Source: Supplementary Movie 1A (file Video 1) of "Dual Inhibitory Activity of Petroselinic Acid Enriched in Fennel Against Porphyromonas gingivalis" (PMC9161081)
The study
The authors test what an n-hexane extract of fennel seeds, and a compound isolated from it, do to the oral bacterium Porphyromonas gingivalis, including its growth, its cell surface and its proteases.

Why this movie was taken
It is the vehicle-control recording (1% DMSO, no extract) for the imaging of extract-treated cells. Live P. gingivalis ATCC 33277 cells, immobilised on a glass slide in PBS, are scanned by high-speed atomic force microscopy (BIXAM system). There is no fluorescent marker; this is a single greyscale panel in which brighter normally means higher (the paper does not state the grey scale). Images were taken at 0.1 fps (one every 10 s) and the movie is shown at 60 times real speed. The field is 3,000 × 2,250 nm (about 9.4 nm per pixel). No clock or scale bar is visible in the frames supplied.

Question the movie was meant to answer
What, if anything, happens to the shape, size and surface of the cells over time after the solvent alone is added?

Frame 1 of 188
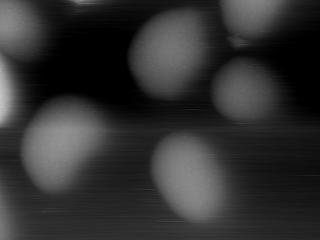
These are living *Porphyromonas gingivalis*, short Gram-negative rods (coccobacilli) that colonise the gum pocket as anaerobes and feed on peptides. From work elsewhere, each cell has an inner membrane, thin peptidoglycan and an outer membrane carrying lipopolysaccharide, fimbriae and the gingipain proteases, which the type IX secretion system delivers to the surface. Turgor pressing on this envelope keeps the cell plump, so a leaking or weakened envelope should show up as wrinkling, pitting, blebbing or loss of height. Here the cells meet only 1% DMSO, testing whether solvent, scanning and nutrient-free PBS alter them without extract.

At the start the envelopes look intact: the whole cells are smooth, convex domes roughly 0.6–0.9 µm across, with no pits or collapsed areas resolvable at this scale, though the tip broadens their outlines and could hide fine detail. They range from nearly round to clearly ovoid, normal for a coccobacillus. One cell is indented on one flank, which could be early division, two cells pressed together or simply a bent shape. A small lump beside a cell at the field's edge is probably an outer-membrane vesicle or debris. One frame cannot show viability, or whether DMSO has already arrived.

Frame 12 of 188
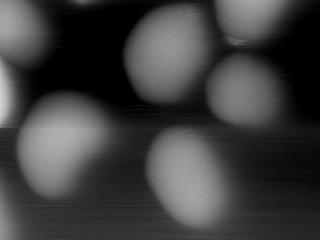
The envelopes hold their shape over this interval, about two minutes if each movie frame is one scan. Every whole cell remains a smooth, convex dome with no resolvable pits, blebs or collapse, so nothing here suggests that turgor is being lost. The cells also stay anchored, with their centres moving only about 20 nm, as expected for immobilised, non-motile bacteria.

The whole cells do look larger and taller, their outlines spreading roughly 10% on all sides and narrowing the gaps between neighbours. The spread comes in jumps between single scans (the first two or three scans, then frames 8 and 12), with slight narrowing in between, and the cells rise together each time. In *E. coli*, passive water movement takes seconds but active volume recovery after osmotic shock takes 15–20 minutes (PMC3325977), which would look smooth rather than stepped. A shared jump therefore fits a changed tip or height scale better than swelling, and growth in PBS is very unlikely at this speed.

The indented cell keeps its notch without clear deepening, giving no sign of division progressing. The small lump persists beside its neighbour but protrudes less, perhaps because that cell's broader outline now covers part of it.

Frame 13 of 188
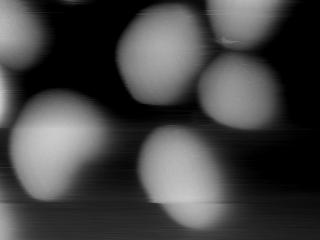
The cells show no clear biological response over this single interval, about 10 s if each movie frame is one scan. They shift together by roughly 70 nm with their spacing nearly kept, which points to drift of the sample or scanner rather than bacterial movement; this species has no flagella. The small lump travels with its neighbouring cell, supporting attachment to that envelope, though it could still be a vesicle or debris.

The sharp notch near one end of the ovoid cell is not a division furrow or a wound: it follows a single scan line, below which the cell stays close to its earlier position, as expected if the shift happened partway through the scan.

Every whole cell remains a convex dome without visible pits or collapse. The cells appear higher again, and some slightly broader, but such a shared jump within one scan favours changed tip or height settings over the swelling considered earlier. The indented cell keeps its notch.

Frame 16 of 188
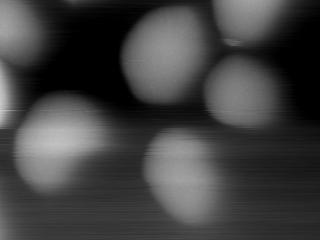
The cells keep their shape with no sign of envelope damage over these three intervals, about 30 s if each movie frame is one scan. The ovoid cell regains an unbroken, smooth outline in the very next scan, far too fast for a wound to heal or a furrow to resolve, which confirms that its notch was a mid-scan shift. The cells creep a little further the same way, then jump back together by about 65 nm at frame 16, to within about 25 nm of where they lay before the shift. A displacement that undoes itself so quickly belongs to the sample stage or scanner, not to the bacteria.

The cells rise once more at frame 14, then appear lower, and several slightly narrower, than at the start of the interval. Real deflation through turgor loss would lower each cell on its own, yet here they fade together while the glass beside the lower cells appears raised. The abrupt bands across the indented and ovoid cells follow scan lines, so unsteady tip tracking is the likelier cause, and small height changes cannot be judged here.

This reversal further weakens the swelling idea. The lump stays with its cell, and the indentation shows no convincing deepening.

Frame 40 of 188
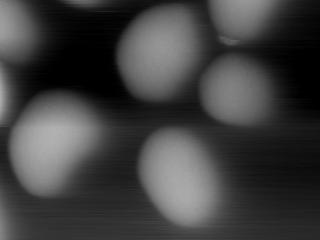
The cells keep their envelopes intact over this longer stretch, about four minutes if each movie frame is one scan, which is what a harmless vehicle should give. The ovoid and indented cells regain smooth, full domes in the very next scan. So the earlier dimming was not turgor loss. After that their height above the glass stays within about 6%, apart from one small rise shared by all cells within a single scan (frame 26), and it sinks slightly again by the end. The cells are therefore not swelling steadily. No pits, wrinkles or blebs can be resolved.

The indented cell keeps the same notch, making active division less likely, though cells in nutrient-free PBS would probably divide slowly if at all. The lump remains attached to its neighbour.

Most cells drift together by about 50 nm, but the cell barely visible at the upper edge reaches abruptly further into the field within one scan (frame 33), against that drift, then draws back slowly. It is probably loosely held and nudged by the tip, or distorted at the border of the scan; growth would be far too slow. Overall shape stability does not prove viability.

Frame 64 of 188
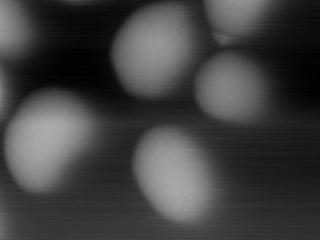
The cell bodies keep their shape for about four more minutes, if each movie frame is one scan. The ovoid, round and indented cells stay smooth and convex without resolvable pits, wrinkles or blebs, consistent with envelopes still holding turgor in solvent alone, although shape would not reveal a slow loss of metabolism. They do lose height slowly, about 5–10% above the glass, and their outlines draw in by about 3%, while the glass brightens. Slow flattening through lost turgor would look like this, but all cells sink together, so a drifting tip force or height scale is at least as likely. The indented cell's notch does not deepen, so division still has no support. The cells drift together by about 60 nm.

The cell at the upper edge draws back with the drift of its neighbours and does not repeat its jump.

The lump at the pole of its neighbouring cell stays attached, but from about midway it turns from a smooth crescent into a more angular, grainy patch. The tip may be rearranging soft material, such as a vesicle cluster or debris, or the same slow change in imaging may show more of it. The adjoining envelope stays smooth, so this is not evidence of new blebbing.

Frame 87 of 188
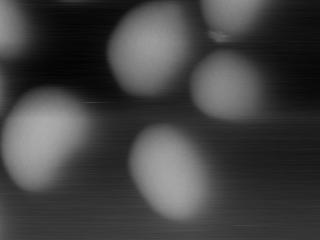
The cells again keep their form for nearly four minutes, if each movie frame is one scan, so the solvent control still shows no envelope failure. The ovoid, round and indented cells remain smooth domes, with no resolvable pits, wrinkles or blebs. They continue to sink together, by about 2–4% in height with outlines drawing in 1–3%, as the glass brightens; that is slower than before and still shared, so it says little about any one cell's turgor. The wall and outer membrane probably still support turgor, although a cell that had stopped metabolising could keep this shape too. The indented cell's flank is no deeper, so the notch now looks more like a stable bend or two pressed cells than a dividing septum. All the cells drift together by roughly 45 nm.

The lump stays on the same pole and remains grainy, ending slightly flatter and more ragged, a small change that reshaping by the tip or altered imaging could produce. A thin streak beside the indented cell appears in the last three scans, at slightly different places and always along the scan direction. Similar streaks cross open glass and the margin of the ovoid cell earlier, so tip slips or passing particles fit better than a fimbria or leaking contents.

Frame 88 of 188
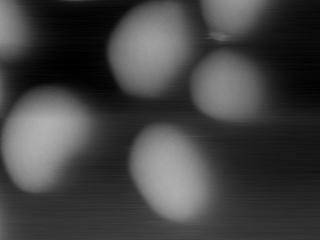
The cells show no convincing biological response in this single interval, about 10 s if each movie frame is one scan. The ovoid, round and indented cells remain smooth, full domes without resolvable pits, wrinkles or blebs, so their envelopes still look intact in solvent alone.

The cells broaden slightly and rise by about 7–10% together, while the glass darkens, undoing part of the slow sinking of the preceding minutes. Swelling under turgor should push the whole outline outward, but here one flank of each cell spreads by about 20 nm while the opposite flank moves by less than 10 nm. A changed tip force, tip shape or height setting is therefore the better explanation, and it makes the earlier sinking look at least partly an imaging effect too: pressing reversibly dents other Gram-negative cells by tens of nanometres (PMC12302410). It probably also makes the indented cell's notch look slightly sharper, so this is not evidence of division.

The polar lump looks flatter and smeared along the scan direction but remains attached. Since it changes in the same scan as every cell, altered imaging of the same material is the likelier cause. The streak beside the indented cell is gone, supporting a brief tip slip or passing particle over a fimbria or sustained leak.

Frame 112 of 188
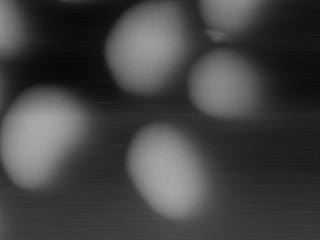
The cells keep their form for about four more minutes, if each movie frame is one scan, so solvent alone still produces no visible envelope failure. The ovoid, round and indented cells stay smooth and convex, without resolvable pits, wrinkles or blebs, consistent with maintained turgor but not proof of viability. Their broadening at the start is lost again: all of them sink by about 8–11% above the glass and their outlines draw in by about 4–5%, as before that jump. A shared, repeated decline fits a drifting tip force or height scale better than cells deflating in step, though a small real flattening cannot be excluded. They drift together by roughly 30 nm, carrying the indented cell's outer flank to the border of the field.

The indented cell's notch does not deepen. The faint step across its body continues over the glass along the scan direction, so it is not a septum.

Short streaks come and go near this cell, at different positions and always along the scan direction. Their recurrence favours repeated tip slips over a single passing particle; a flicking surface filament cannot be excluded.

The polar lump changes from a flat smear to a more compact, pointed patch but stays attached. It does so as the cells sink, so a changing view of the same material is likelier than new blebbing.

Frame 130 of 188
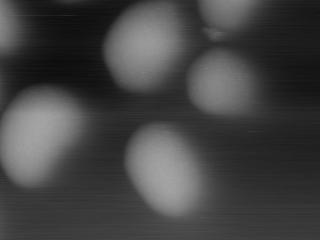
The cells still hold their form after about three more minutes in solvent alone, if each movie frame is one scan. The ovoid, round and indented cells stay smooth, convex domes without resolvable pits, wrinkles or blebs, and they drift together by only about 25 nm. They go on sinking together, by about 7% in height above the glass with outlines drawing in by about 3–4%, while the glass brightens. Because every cell sinks alike, this does not single out any cell as losing turgor, and their envelopes probably still resist it, though viability remains untested. The indented cell's notch does not deepen, so it still gives no sign of division.

The polar lump loosens from a pointed patch into a more ragged, lobed one but stays attached, either soft material pushed about by the tip or the same material imaged differently, while the adjoining envelope stays smooth.

Brief streaks also appear near other cells and over open glass, as they did occasionally earlier, so they are not tied to the indented cell's steep flank; tip slips or passing particles fit better than a filament on that cell. Faint specks on a few cells in the last scan are probably tip noise, not surface damage.

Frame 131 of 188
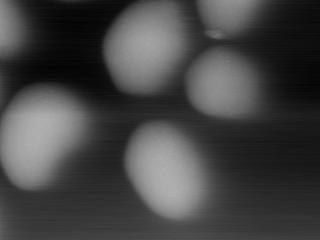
The cells show no convincing biological response in this single interval, about 10 s if each movie frame is one scan. The whole cells jump broader and higher together, by about 15–20% in height above the glass. They spread by some 30–40 nm along one flank and the lower ends and by only 15–25 nm on the opposite sides, while the open glass darkens. Turgor-driven swelling would probably be less uniform between cells and less one-sided, so a changed tip, tip force or height scale fits better, as in the similar jump at frame 88. Both jumps undo a slow shared sinking, so that sinking is probably largely an imaging effect as well rather than deflation. The round cell and its larger neighbour also gain similarly straightened lower edges, which suggests a shared tip imprint rather than deforming walls.

The envelopes stay smooth without resolvable pits or wrinkles, and most of the specks have gone, supporting noise over damage. The indented cell's notch looks a little more distinct, but the same change could explain that without division.

The polar lump turns from ragged to a smoother, compact crescent in the same scan, so it is more likely the same material seen by a different tip than soft material newly pushed against its cell.

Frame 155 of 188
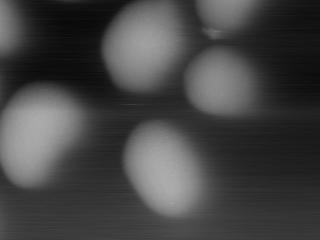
The cells keep their form for about four more minutes in solvent alone, if each movie frame is one scan. The ovoid, round and indented cells stay smooth and convex without resolvable pits, wrinkles or blebs, as expected if their envelopes still hold turgor, though this cannot show that they are metabolising. They drift together by only about 15–20 nm.

The broadening of the last interval does not progress: the flanks that spread draw back slightly and the glass brightens again. Growth or swelling would not be expected to reverse this way, so a changing tip or height scale remains the better reading. The indented cell's notch stays as shallow as before, again without sign of division.

The polar lump switches between a compact crescent and a ragged, lobed patch, ending ragged but still attached. This back-and-forth suggests the same soft material being repeatedly nudged by the tip, or imaged differently, rather than a vesicle growing from the envelope. A lone speck near the ovoid cell's pole in the last scan is probably noise.

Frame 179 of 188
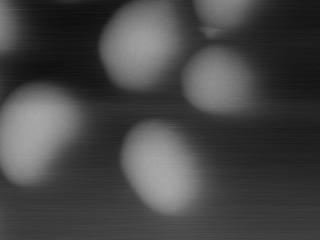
The cells keep their form for about four more minutes, bringing the record to nearly 30 minutes in solvent alone if each movie frame is one scan. The ovoid, round and indented cells stay smooth and convex without resolvable pits, wrinkles or blebs. They again sink slowly together, by about 5–8% in height above the glass with outlines drawing in by about 3–4%. This repeats the pattern seen before each earlier jump, so a drifting tip force or height scale remains likelier than turgor falling in every cell at once. Otherwise they look as envelopes still resisting turgor should, though dormant or recently dead cells with intact walls could look the same. The cells drift together by roughly 30–35 nm, and the indented cell's notch still does not deepen, so it again gives no sign of division.

The polar lump turns from ragged and lobed to a fainter, pointed wedge, much as it looked earlier when the cells stood low. It stays attached, consistent with the same material seen or nudged differently rather than a growing vesicle. The speck at the ovoid cell's pole does not persist, supporting noise over damage, and the streaks beside the indented cell again come and go without leaving any mark on its envelope.

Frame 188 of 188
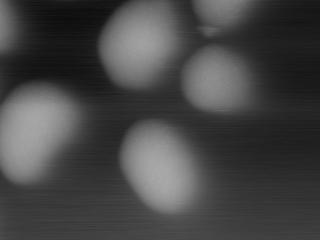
The cells do not visibly change over this last minute and a half, if each movie frame is one scan. The ovoid, round and indented cells stay smooth, convex domes and drift together by only about 15 nm, with heights and outlines steady to within a few per cent. The polar lump flattens slightly but stays attached, a change no larger than its earlier flicker.

Over roughly 31 minutes, the cells show no collapse, pitting, blebbing or division that can be resolved here. The wall and outer membrane therefore probably still contain turgor, with 1% DMSO, PBS and repeated tip contact causing no gross damage. The slow sinking seen earlier, shared by all cells and partly undone within single scans at frames 26, 88 and 131, points mainly to the tip or height scale. Together with those steps it limits any exact claim about size, since it could mask small swelling or shrinkage.

The absence of growth or division says little, because this slow-growing anaerobe has no nutrients in PBS. Nor does intact shape show that the cells are metabolising, or that fimbriae and gingipains are unaffected.

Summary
*Porphyromonas gingivalis* is a Gram-negative coccobacillus. From other work, turgor keeps the cell plump, and thin peptidoglycan and the outer membrane carry the load. Envelope failure should therefore appear as pitting, wrinkling, blebbing or collapse. Over about 31 minutes in 1% DMSO (if each movie frame is one scan), none could be resolved, and the whole cells stayed smooth, convex domes.

Cells became about 10% broader and higher by about 2 minutes, in jumps between single scans, peaked at frames 13–14 with a brief sideways shift, and fell back by frame 17. From then on they sank slowly together (roughly 15–20% in height above the glass from frame 26 to 87), jumped back up within one scan at frames 88 and 131, and sank again after each. Such shared, resetting changes fit altered tip force or height tracking better than swelling or deflation.

The cells drifted together by roughly 300 nm overall, and the indented cell's notch never convincingly deepened. The lump at one cell's pole repeatedly changed form but stayed attached. The cells probably kept intact envelopes, but viability was not tested.

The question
The movie answers it partly. In solvent alone, cell shape is stable: the ovoid, round and indented cells are recognisably the same in frames 1, 88 and 188, with no progressive deformation or division, although the indented cell's outer flank drifts out of the field late on.

Size is less certain. At half height the last outline of the ovoid cell is within about 2% of the first and that of the round cell about 8% broader, but both moved by more than this in between. The steps at frames 8–16, 26, 88 and 131 and the slow declines between them implicate the tip or height scale; a small real flattening or swelling cannot be excluded.

The surface shows no gross damage, and its fine texture does not increase. This kind of imaging can reveal blebs: curry leaf extract raised visible ones on *P. gingivalis* within 7 minutes (PMC8538566), and a companion recording, judged from file order to be extract-treated, turns lumpy. Blurred flanks and about 9 nm sampling could still hide finer changes. When DMSO was added is not visible, so a fast early response could be missed.

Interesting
The polar lump takes crescent, ragged and wedge forms (frames 16, 88, 131, 188) without detaching. Its form largely follows the apparent height of all the cells and switches in the same scans, so much of the change is probably a different view of one structure. It could be clustered outer-membrane vesicles, shed surface material or debris; softness is plausible but not shown. Varying tip force, lipopolysaccharide or gingipain immunolabelling, and electron microscopy would test this.

The indented cell keeps its notch for about half an hour. It may be a stalled division, two pressed cells or a bent cell; confidence is low. A membrane dye or fluorescent D-amino acid would reveal a septum, and returning cells to anaerobic medium would show whether division resumes.

The slow shared sinking and its sudden resets affect all whole cells. In *Pseudomonas aeruginosa*, tip forces of up to 500 pN dent the cell reversibly by 55–145 nm (PMC12302410), so drifting force could produce it, though slow softening is possible. Rigid beads scanned beside cells, with calibrated heights, recorded force and a DMSO-free PBS control, would separate these.

